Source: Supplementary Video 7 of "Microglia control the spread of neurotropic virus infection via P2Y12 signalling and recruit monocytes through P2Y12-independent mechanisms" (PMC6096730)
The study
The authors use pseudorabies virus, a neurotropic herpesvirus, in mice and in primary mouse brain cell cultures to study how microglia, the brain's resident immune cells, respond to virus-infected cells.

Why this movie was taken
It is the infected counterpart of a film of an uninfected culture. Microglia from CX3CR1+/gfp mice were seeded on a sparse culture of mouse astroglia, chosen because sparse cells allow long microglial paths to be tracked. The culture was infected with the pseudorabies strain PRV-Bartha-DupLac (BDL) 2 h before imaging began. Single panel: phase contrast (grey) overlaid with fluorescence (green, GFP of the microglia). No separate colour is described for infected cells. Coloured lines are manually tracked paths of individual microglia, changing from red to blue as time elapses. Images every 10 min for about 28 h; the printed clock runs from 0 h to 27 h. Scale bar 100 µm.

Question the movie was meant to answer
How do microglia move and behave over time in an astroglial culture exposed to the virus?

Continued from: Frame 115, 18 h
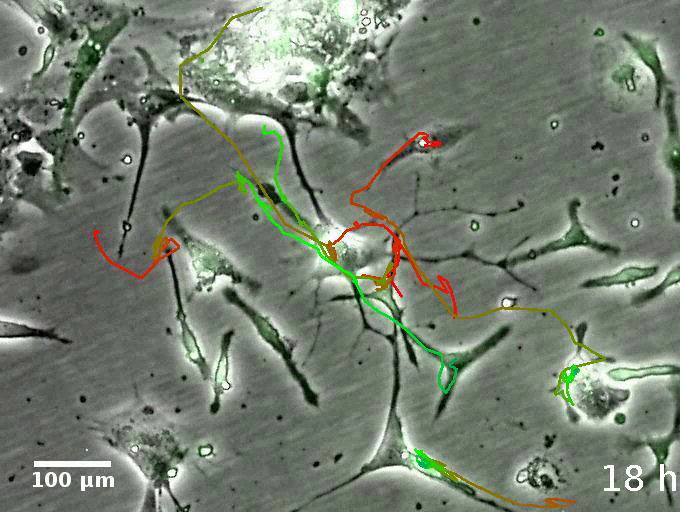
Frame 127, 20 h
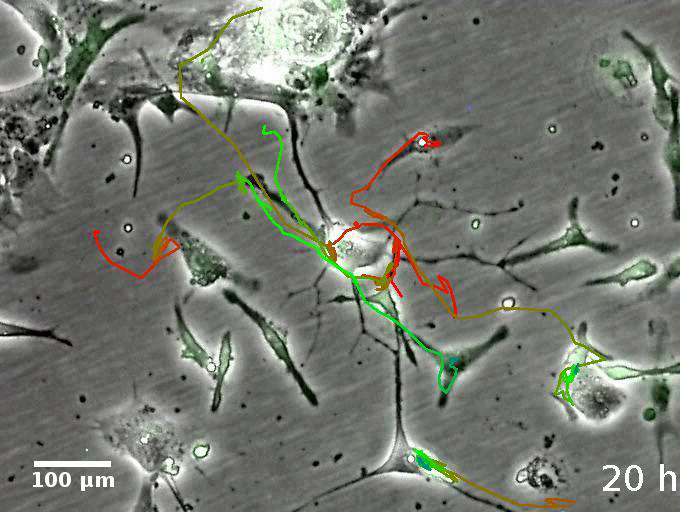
Astroglial processes are now pulling in around the large debris mass while most microglia hold their positions. The inner-left host, drawn up against that mass, shortens its long lower process by roughly 70 µm, mostly within about 20 min, then stops. The edge beneath the mass smooths into a broader arc, and short spikes remain at its left end. Local adhesion loss followed by actomyosin tension would explain this. About 22 h after infection, cytopathic change is plausible but still unproven.

The central astroglial body, bright-edged since around 13 h, becomes brighter and more angular, and the broad bases of its lower branches narrow to thin lines. The branches persist and microglia overlap them, but the contraction now looks progressive rather than passing.

The microglia that left the captured body withdraws its long tail, probably completing rear release, and now touches its spindle-shaped neighbour. The granular sheet condenses into a sharper GFP-positive cell, so it is probably a microglia carrying engulfed material. On the central cell's upper process, another microglia extends a thin lamella and retracts it within an hour, a brief probe.

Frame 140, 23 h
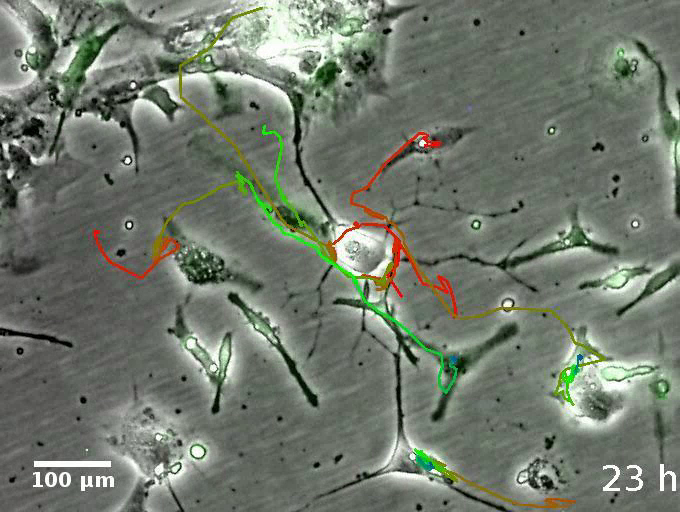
The central astroglial cell contracts further: its body becomes a smoother, bright-edged oval with a sharp nucleus, while its upper-right branches look thinner. Because it has been bright-edged since about 13 h and keeps tightening, early cytopathic rounding at about 25 h after infection is more plausible, though microglia could still be overlying or pulling it, and the main branches persist.

A microglia on its upper process shifts about 50 µm toward this body, yet repeatedly spreads and withdraws a thin lamella in the opposite direction, so actin-driven probing is uncoupled from net travel. The sheet-like microglia at the former captured body fills with phase-bright vesicles, consistent with engulfed material in phagosomes, although stress vacuolation would look similar.

Beneath the large debris mass, the astroglial edge draws up another 25–30 µm, suggesting continued tension. A GFP-positive lamella fans out from the middle of that edge, so a microglia sits there, while the long process hanging further left carries no GFP and still looks astroglial.

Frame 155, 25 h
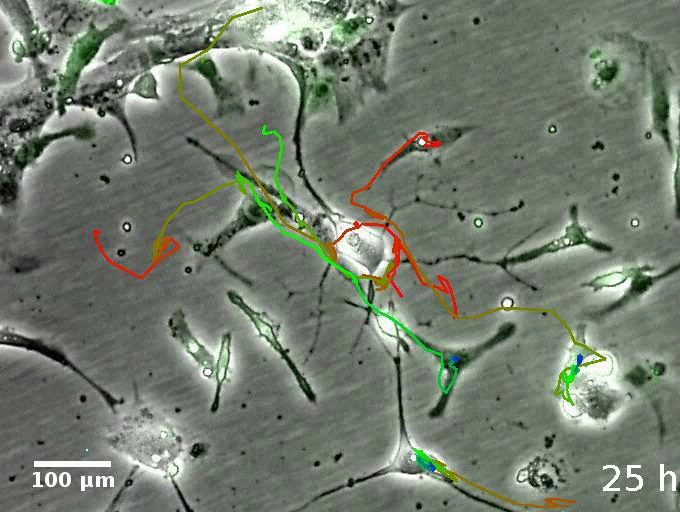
A microglia at the outlying clump now breaks down. For hours it had lain against the debris with a long arm held out. At the start of this interval it loses the arm and balloons into a clear sphere within about 10 min, and its GFP falls to about a third within 20 min and does not recover. That fits membrane failure with leakage of the cytosol, so it has probably died; a second clear bulge then grows on the opposite side of the clump.

The vesicle-laden microglia returns to the central astroglial cell. It sends out a new arm that reaches the upper process within about 30 min, and over roughly the next 30 min its body follows by nearly 100 µm, leaving dark granules and thin fibres behind, as expected when a front anchors before the rear releases. Its phase-bright vesicles become sparser, perhaps by phagosome maturation, and such active migration argues against damaging stress vacuolation. On the same process, the neighbour's faint lamella narrows into a dense extension that persists for over an hour.

The host stays contracted, now more angular. In the last 10 min a microglia lying along its lower branch draws its body into a phase-bright oval; mitosis, detachment or early death could each explain that. At about 27 h after infection, cytopathic change is more plausible, but the host's branches remain attached.

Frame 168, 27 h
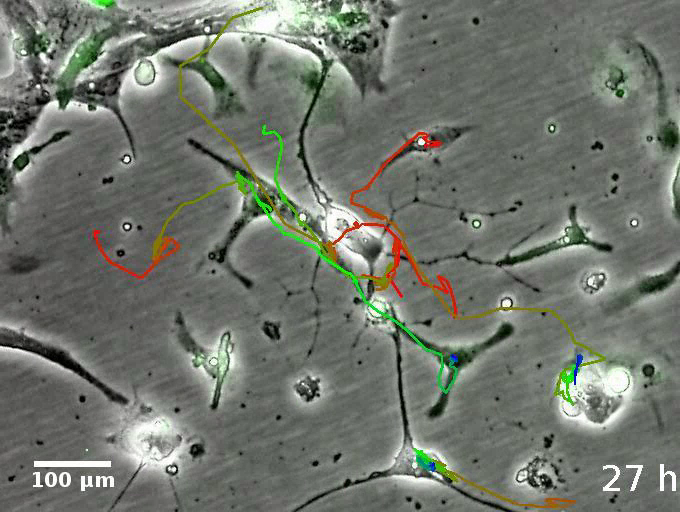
Microglial death now spreads, the clearest damage in this movie. The GFP-positive spindle below the central astroglial cell, which had moved up to the captured body around 12 h, holds its shape for about an hour. It then abandons its upper end along a beaded strand, pulls into its lower tip, rounds up phase-bright and becomes a dark, granular remnant without visible GFP, all within about 50 min. A GFP-positive microglia near the outlying clump goes through the same rounding and collapse earlier. Neither divides, unlike the earlier mitotic cells. The loss of phase brightness and GFP suggests membrane rupture, probably lytic death or late apoptosis. At about 29 h after infection, productive infection or toxic load from engulfed material could explain it; culture stress could too. Microglia infected with the related herpes simplex virus are known to die rapidly by apoptosis (PMC1866225).

No microglia visibly approaches either remnant yet. The lower-left astroglial cell contracts to a smaller, brighter body with thinner processes, and the clear sphere at the outlying clump persists. The central host remains contracted but attached. The microglia that had balled up on its lower branch draws in its remaining arms, becomes round and vesicular, and neither divides nor re-spreads, so it is probably dying too.

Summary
Microglia patrol by pushing out an actin-driven front, anchoring it and then releasing the rear, often using astroglial processes as tracks. At 0 h most are rounded or compact; by 3 h many have spread, several have divided, and some scavenge debris. Between 2 and 4 h they gather on the central astroglial cell, then disperse from 6 to 9 h, one travelling about 400 µm and another crossing open substrate to a debris clump. Around 9 h one microglia hauls a rounded cell about 115 µm; the cargo's phase-bright body shrinks sharply around 17 h inside a granular GFP-positive microglia, which fills with vesicles by 23 h and then migrates on, so it was probably engulfed. Astroglia retract from 8 h, at first partly reversibly. At the left, a beaded process disappears by 17 h. The central body turns bright-edged around 13 h, never re-flattens and tightens further after 20 h, while its thinning branches remain attached. After about 17 h the tracked microglia add little path, although an untracked one still moves nearly 100 µm around 25 h. From 23 h microglia collapse: one balloons and loses GFP at the outlying clump, two end as granular remnants by 27 h, and a fourth rounds on the central cell.

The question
The movie answers this partly. Microglia explore, visit astroglia repeatedly, follow processes, cross between hosts, return to damaged material and probably engulf a compromised cell. The 3, 9 and 17 h frames show these long, turning paths; the 27 h frame shows only short late additions, with the remaining tracked cells near the outlying clump, the lower astroglial cell and the crossing site. In the uninfected film the one tracked microglia still adds over 100 µm after 20 h, most astroglia stay spread, and I saw no GFP-positive cell collapse, though other cells there do round up and break down. Targeted recruitment is likely at debris, but attraction to infected cells is unproven: infection is unmarked, the central gathering was temporary, and contact guidance explains many routes. One track per control field cannot establish a virus effect on speed.

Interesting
Late tracked microglia nearly stop, and at least three, probably four, microglia collapse from 23 h. Infection, toxic engulfed material or culture stress could link these events; microglia infected with herpes simplex virus are known to die by apoptosis (PMC1866225). I am confident of the slowdown and collapse in these few cells, but not of the cause. A fluorescent viral reporter with a death dye, in infected and mock cultures, would test this.

Around 3 h one microglia takes a debris clump that another had held. This could be shared clearance or failed uptake. The transfer is fairly certain; cooperation is a guess. pH-sensitive labelled debris and membrane dyes would show whether cargo is internalised or passed on, here and for the captured cell.

The central astroglial body contracts from about 13 h while its branches stay attached. Viral disruption of the cytoskeleton could do this, as could microglial pulling. I am fairly sure of the contraction, although microglia overlap it. Infection reporters in astroglia with and without microglia, plus actomyosin inhibition and traction imaging, would separate these causes.

